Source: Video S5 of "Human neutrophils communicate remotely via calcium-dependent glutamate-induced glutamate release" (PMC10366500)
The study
The authors isolate neutrophils from the blood of healthy volunteers, keep them semi-suspended on coated coverslips, stimulate one cell and use patch-clamp, calcium imaging and glutamate imaging to test whether and how neighbouring cells respond, with blockers of different glutamate receptors.

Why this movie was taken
It is an example from the blocker experiments, with the broad-range metabotropic glutamate receptor blocker MCPG (400 µM in the summary data). Cells are loaded with the calcium indicator Fluo-4, brighter when intracellular calcium rises. Single wide-field fluorescence panel in false colour (relative intensity; here black and blue are low, green to yellow higher). One cell is stimulated, in this series by current through a whole-cell patch pipette; the red dot marks stimulus onset at that cell. The red clock runs from 0.0 to 105.0 s, about 0.5 s per frame. No scale bar; pixel size for this movie is not stated.

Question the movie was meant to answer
With metabotropic glutamate receptors blocked, does calcium change in the stimulated cell and in its neighbours, in which cells, and when?

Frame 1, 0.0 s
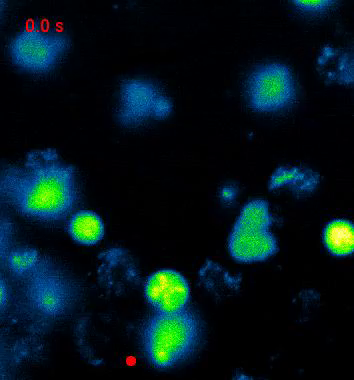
These are human neutrophils loaded with Fluo-4. At rest, they keep cytosolic calcium low by pumping it out of the cell and into the endoplasmic reticulum. Activation usually releases stored calcium through IP3 receptors, and store-operated channels then let more in. The experiment asks whether one stimulated cell signals to others. Glutamate is the candidate messenger, and in other cells group I metabotropic receptors couple it through Gq and phospholipase C to store release. MCPG should block that route but leaves ionotropic receptors and other transmitters, such as ATP, available.

The frame gives the baseline, or the very onset of stimulation, since the marker is already present beside the lower cell of a touching pair, probably the patched one. That cell's upper partner is compact and round, with brighter lobes that probably reflect dye in its segmented nucleus. Other cells are round or irregular and elongated, suggesting different degrees of adhesion or polarisation. Several faint, patchy bodies keep only punctate dye, so they are probably damaged cells or cells with compartmentalised indicator.

Brightness varies widely between cells, but Fluo-4 signal also depends on loading, thickness and focus, so the bright cells need not have high calcium. Only changes within each cell over time will show a response.

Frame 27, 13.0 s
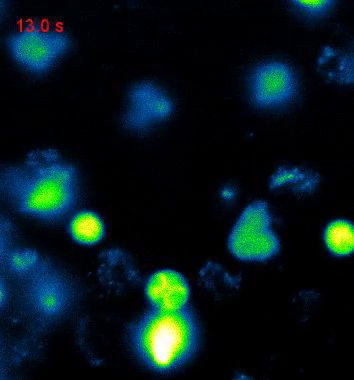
The stimulated neutrophil mounts a large calcium rise despite MCPG, so its own response does not appear to need the blocked metabotropic receptors. Its Fluo-4 signal creeps up from the first 1–2 s, steepens after about 5.5 s and saturates the centre of the cell by 11–13 s. The stimulus marker disappears after 10 s, yet calcium keeps rising. A ramp over seconds suggests sustained entry, perhaps with store release, rather than a brief voltage-gated spike; leak around the patch could also contribute.

A neighbour responds too. The separate round cell to the left, roughly three cell diameters away, brightens steadily from about 5 s to 13 s without changing shape, while the round cell at the far right fades. It lies well beyond the stimulated cell's glow, so its calcium probably rises, almost together with the stimulated cell's. A messenger that bypasses the blocked receptors could do this, for example glutamate acting on NMDA receptors: activated human neutrophils release glutamate and respond through these receptors (PMC6796524). Coincident activity remains possible. A cell cut off by the upper edge starts to brighten from about 10 s, through a calcium rise or movement into view.

The touching partner stays near its starting level, its lobed pattern intact, which argues against strong calcium spread through the contact so far. The irregular cell to the right makes its notch shallower without a clear calcium rise, so it remains motile.

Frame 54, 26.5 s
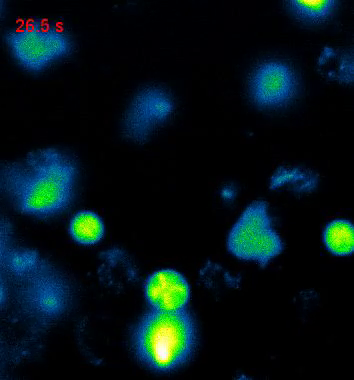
The stimulated neutrophil passes its calcium peak and begins to recover. Its saturated area is largest at about 19 s, then shrinks by 26.5 s to a small spot at the end away from its partner. Calcium removal now probably outpaces entry and release, through plasma-membrane pumps and SERCA uptake into the endoplasmic reticulum. Dye loss into a whole-cell pipette could add to the fall. The signal is still above its starting level, so recovery is incomplete.

The left round neighbour holds its raised calcium from about 13 to 23 s. The cell at the upper edge climbs to a high level by about 23 s; part of that gain may be movement into view. The touching partner edges upward to about 23 s, although the round cell at the far right fades throughout, so a small, slow calcium rise in the partner is possible. At 24 s every cell dims together in a single frame, which is a change in the imaging rather than calcium loss; the slower fading before and after it is probably photobleaching.

The irregular neutrophil to the right pushes out a small pointed protrusion, presumably actin-driven, without a clear calcium rise, so it remains alive and motile.

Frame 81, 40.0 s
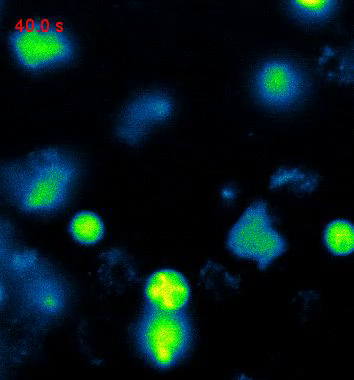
The stimulated neutrophil keeps clearing calcium: its last saturated spot is gone by about 29 s, and the decline then slows. By 40 s its signal is no brighter than its partner's, with a small maximum persisting at the end away from the contact. Slowing extraction as calcium falls would fit pump-driven recovery, though dye dilution into the pipette remains possible.

The touching partner brightens slightly as the stimulated cell dims, so stray light from that cell cannot explain the gain. Unresponsive cells fade over the same period, so the partner's calcium is probably climbing slowly. The left round neighbour fades in step with unresponsive cells, which suggests that its calcium stays raised beneath the bleaching.

The irregular neutrophil at the far upper left now brightens, gradually from about 29–31 s and most clearly by 38–40 s, while its outline fills out. The gain is spread through the cell and opposes the general fading, so calcium probably rises, though thickening or a focus shift could contribute. A blurred cell at the upper right gains modestly from about 31 s. A delayed relay that bypasses the blocked receptors is possible, as is spontaneous calcium activity, which neutrophil-like cells also show at rest (PMC12354650).

The irregular cell to the right enlarges its protrusion and the faint cell above it stretches, without matching calcium rises.

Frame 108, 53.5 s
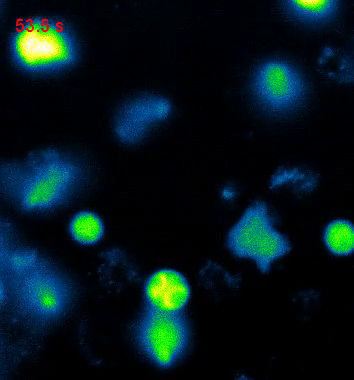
The neutrophil at the far upper left is now having a strong calcium rise. It climbs steadily from 40 s and reaches the top of the display by 52–53.5 s. The outline barely changes meanwhile, so the thickening or focus shift considered earlier cannot easily explain the gain. A whole-cell ramp over more than 20 s fits store release followed by store-operated entry, though the movie cannot separate them.

The blurred cell at lower left also starts a calcium rise, brightening from about 42 s around its central spot. Its blurred halo brightens and spreads with the spot instead of sharpening, so movement into focus is the less likely reading.

The cause remains open. A small messenger should diffuse across the gap to the upper-left cell, roughly eight cell diameters, within seconds, reaching nearer cells first. The left round neighbour did rise first, but the lags since then are much longer than diffusion alone. Cells may differ in sensitivity, pass the signal on slowly, or fire spontaneously. In the study's unblocked example, neighbours also rise tens of seconds apart and in no order of distance, so lateness alone does not exclude a relay.

The touching partner holds its level while unresponsive cells fade, so its slow calcium gain probably persists. The stimulated neutrophil keeps recovering, now dimmer than its partner, while the irregular cell to the right extends its corners without a clear calcium rise.

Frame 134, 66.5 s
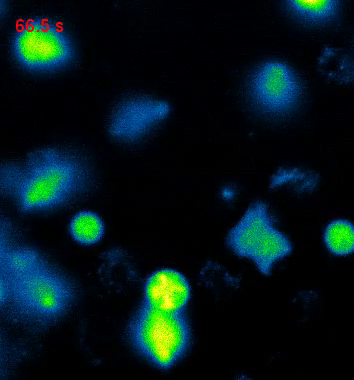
The stimulated neutrophil starts a second calcium rise with no new stimulus marker. Its signal stays low until about 58 s, edges up by 60–62 s, then climbs through the cell body to exceed its partner's edge and match its lobes by 66.5 s. Emptied stores could have refilled through SERCA and released again, as in calcium oscillations of other cells, or entry, including leak at the patch, may have resumed. The cell broadens slightly, which could add a little signal. This rebound shows that dye loss into the pipette was at most a partial cause of the earlier fall.

The blurred lower-left cell completes the rise of a clear calcium transient: it peaks at about 59 s, with its bright region several times wider than at 50 s, and then declines. The far upper-left neutrophil peaks at about 54–55 s and falls quickly after 57 s. Recovery makes a reversible transient more likely than membrane failure. These two cells peak within about 5 s of each other while the stimulated cell is at its lowest, so neither peak follows a fresh calcium rise there.

The touching partner gains a little more signal from about 62 s; light from the reviving stimulated cell may add to this. The wedge-shaped cell at left starts to brighten slowly from about 53 s against the general fading, through calcium or thickening. The left and right round cells fade. The faint bean-shaped cell near the centre fills its notch and becomes wedge-shaped, without a calcium rise.

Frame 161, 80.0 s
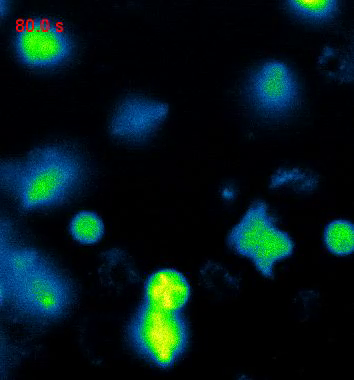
The stimulated neutrophil completes a second calcium transient. Its signal climbs to a near-saturated peak at about 71–73 s, then falls until its body is back near its 66.5 s level by 80 s. This peak is briefer and less saturated than the first, as expected if partly refilled stores released less calcium before pumps and SERCA took over. A steadily worsening leak at the patch now looks less likely, since calcium recovers, although a leak that reseals could also do this.

The irregular neutrophil to the right begins to brighten, faintly from about 70 s and clearly by 76–80 s, across most of its body with little change in outline. This is probably an early calcium rise. It overlaps the stimulated cell's second peak, so an MCPG-resistant signal is possible, but spontaneous activity during spreading remains plausible.

The touching partner reaches its brightest at about 69–75 s and then eases, in step with the stimulated cell. Stray light from its neighbour may explain part of this short bump, though not the slower gain beneath it. The lower-left cell brightens again slightly at 76–80 s without repeating its earlier peak.

The far upper-left neutrophil levels off until about 76 s and then continues its slow recovery, while the faint central cell retracts its narrow tip into a broader wedge without a calcium rise.

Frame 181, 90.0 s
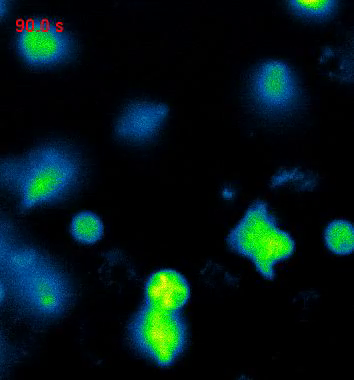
The irregular neutrophil to the right is now having a sustained calcium rise, which supports the earlier reading of an early response. Its signal climbs through the whole body from 80 s, fastest at 82–88 s, and levels off at 88.5–90 s, highest in the broad right-hand lobe. That lobe may simply be thicker, so this need not be a local calcium source. The outline changes little, so flattening or retraction cannot easily account for the gain. Store release with store-operated entry is the likely source.

The trigger is still unclear. The stimulated cell's first, larger peak produced no comparable rise here, so a direct, fast relay from that cell is unlikely. Spontaneous activity, or a slow or cell-specific MCPG-resistant signal, remains possible.

The stimulated neutrophil clears calcium until about 85–87 s, then levels off above its pre-rebound level, suggesting that residual entry or leak balances removal. The touching partner dims slightly, at about the rate of general fading, so its calcium probably holds. The left round neighbour now fades faster than the round cell at the far right, which suggests that its long calcium rise is finally subsiding. The far upper-left neutrophil keeps recovering.

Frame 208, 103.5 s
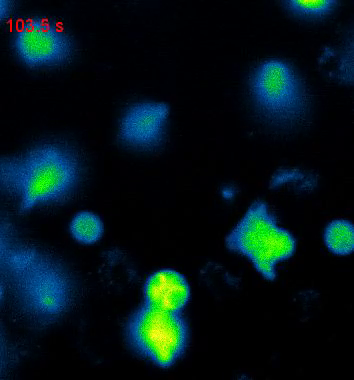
The stimulated neutrophil makes a third, smaller calcium rise with no new stimulus marker. It climbs from about 90 s and holds a plateau from 96 to 103.5 s, well below the first peak. Repeated partial rises fit store release and refilling, although fluctuating entry or leak at the patch could do the same.

The irregular neutrophil to the right rises further after 93 s to its highest calcium at about 97–98 s, then falls quickly, back below its 90 s level by 103.5 s. This step on top of a sustained rise could be renewed store release. Removal now exceeds entry, although thinning of its left corner could add to the dimming there.

The touching partner dims less than the round cells to either side, so its slow calcium gain probably persists. The left round cell keeps losing its earlier rise. The wedge-shaped cell at left broadens and stays brighter than it was midway through the movie, despite fading elsewhere; a slow calcium rise or thickening could do this.

The faint central cell rounds up and brightens slightly at its centre, probably because it thickens.

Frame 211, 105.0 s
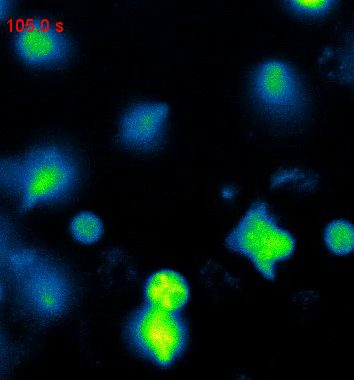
The neutrophils change little over this last 1.5 s. The stimulated cell stays close to the plateau of its third, smaller rise, so calcium entry or release roughly balances removal, and the irregular cell to the right remains elevated while it declines. The movie ends before either recovers, so it cannot show how long these rises last.

With MCPG present, the stimulated neutrophil produced one large and two smaller calcium rises, and several neighbours responded. The left round cell rose from about 5 s, almost together with the stimulated cell; the far upper-left cell from about 30 s; the blurred lower-left cell from about 42 s; and the irregular right-hand cell from about 70–75 s. The touching partner probably gained calcium slowly, since it kept its signal while unresponsive cells faded by about half. The early neighbour fits a messenger that does not need metabotropic glutamate receptors; the later ones could be a slow relay or spontaneous activity. Their lack of order with distance does not decide this, because neighbours in the study's unblocked example also rise out of order.

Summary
Neutrophils raise cytosolic calcium by releasing stores and admitting calcium through the membrane, then lower it with pumps. Fluo-4 follows this in each cell. With MCPG present, the stimulated neutrophil rose from the first seconds, steeply after 5.5 s, saturated the display by 11–13 s and was recovering by 26.5 s. It rose again from about 60 s to a smaller peak at 71–73 s, and a third time from about 90 s to a low plateau that lasted almost to the end. Store release and refilling could produce this series, as could fluctuating entry or leak at the patch.

Several other cells also responded. The separate round cell to the left rose from about 5 to 13 s, held to 23 s, and probably stayed raised beneath the general fading until about 80 s. The far upper-left neutrophil rose from about 30 s, peaked at 54–55 s and then partly recovered. The blurred lower-left cell rose from about 42 s, peaked at 59 s and declined. The irregular neutrophil to the right spread its corners, rose from about 70–75 s, peaked at 97–98 s and was falling at the end. A cell at the upper edge brightened from about 10 to 23 s, through calcium or movement into view. The touching partner probably gained calcium slowly. All cells dimmed together at 24 s in one imaging step, and unresponsive cells otherwise faded smoothly, as in photobleaching.

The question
Under MCPG, calcium rises in the stimulated cell (from 1–2 s, saturated at 13 s) and in neighbours: the left round cell (5–13 s), the far upper-left cell (30–54 s), the lower-left cell (42–59 s) and the right-hand cell (70–98 s). So blocking metabotropic glutamate receptors does not silence the neighbours here, and the earliest rises almost with the stimulated cell. This fits the authors' statement that the neighbours' rise was prevented by the NMDA receptor blocker CPP but not by MCPG. In their unblocked example most cells also rise, at very different times and in no order of distance; in the other blocker example, probably CPP, one neighbour close to the stimulated cell rises and most separate cells only fade. The movie cannot show which messenger acts, nor how many of the late rises are spontaneous, because it has little or no prestimulus baseline and contains one stimulated cell.

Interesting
1. The left round cell rises within seconds of the stimulated cell, while the touching partner gains only slowly. Contact therefore seems not to be required, and cells probably differ in sensitivity. A relay through NMDA receptors is plausible, since activated human neutrophils release glutamate and respond to it through these receptors (PMC6796524), but ATP is an alternative. Confidence in the rise is high and in its cause moderate. Repeating the recording with MCPG plus CPP, and with ATP breakdown, would test it.

2. The right-hand cell spreads (26.5–66.5 s) before its calcium rises, and the upper-left cell also changes shape around its rise. Adhesion might contribute: β2-integrin bonds under tension trigger calcium signals in neutrophils (PMC9497066). Spontaneous activity is another option, as seen in neutrophil-like cells (PMC12354650). Confidence is low to moderate, since other cells reshape without a clear rise. Unstimulated recordings, with and without integrin-blocking antibodies, would test both.

3. The stimulated cell rises repeatedly after one marked stimulus, possibly through store cycling. The rises are clear, but their mechanism is uncertain. Recording patch current alongside calcium, removing external calcium or blocking SERCA would separate store cycling from entry or leak.

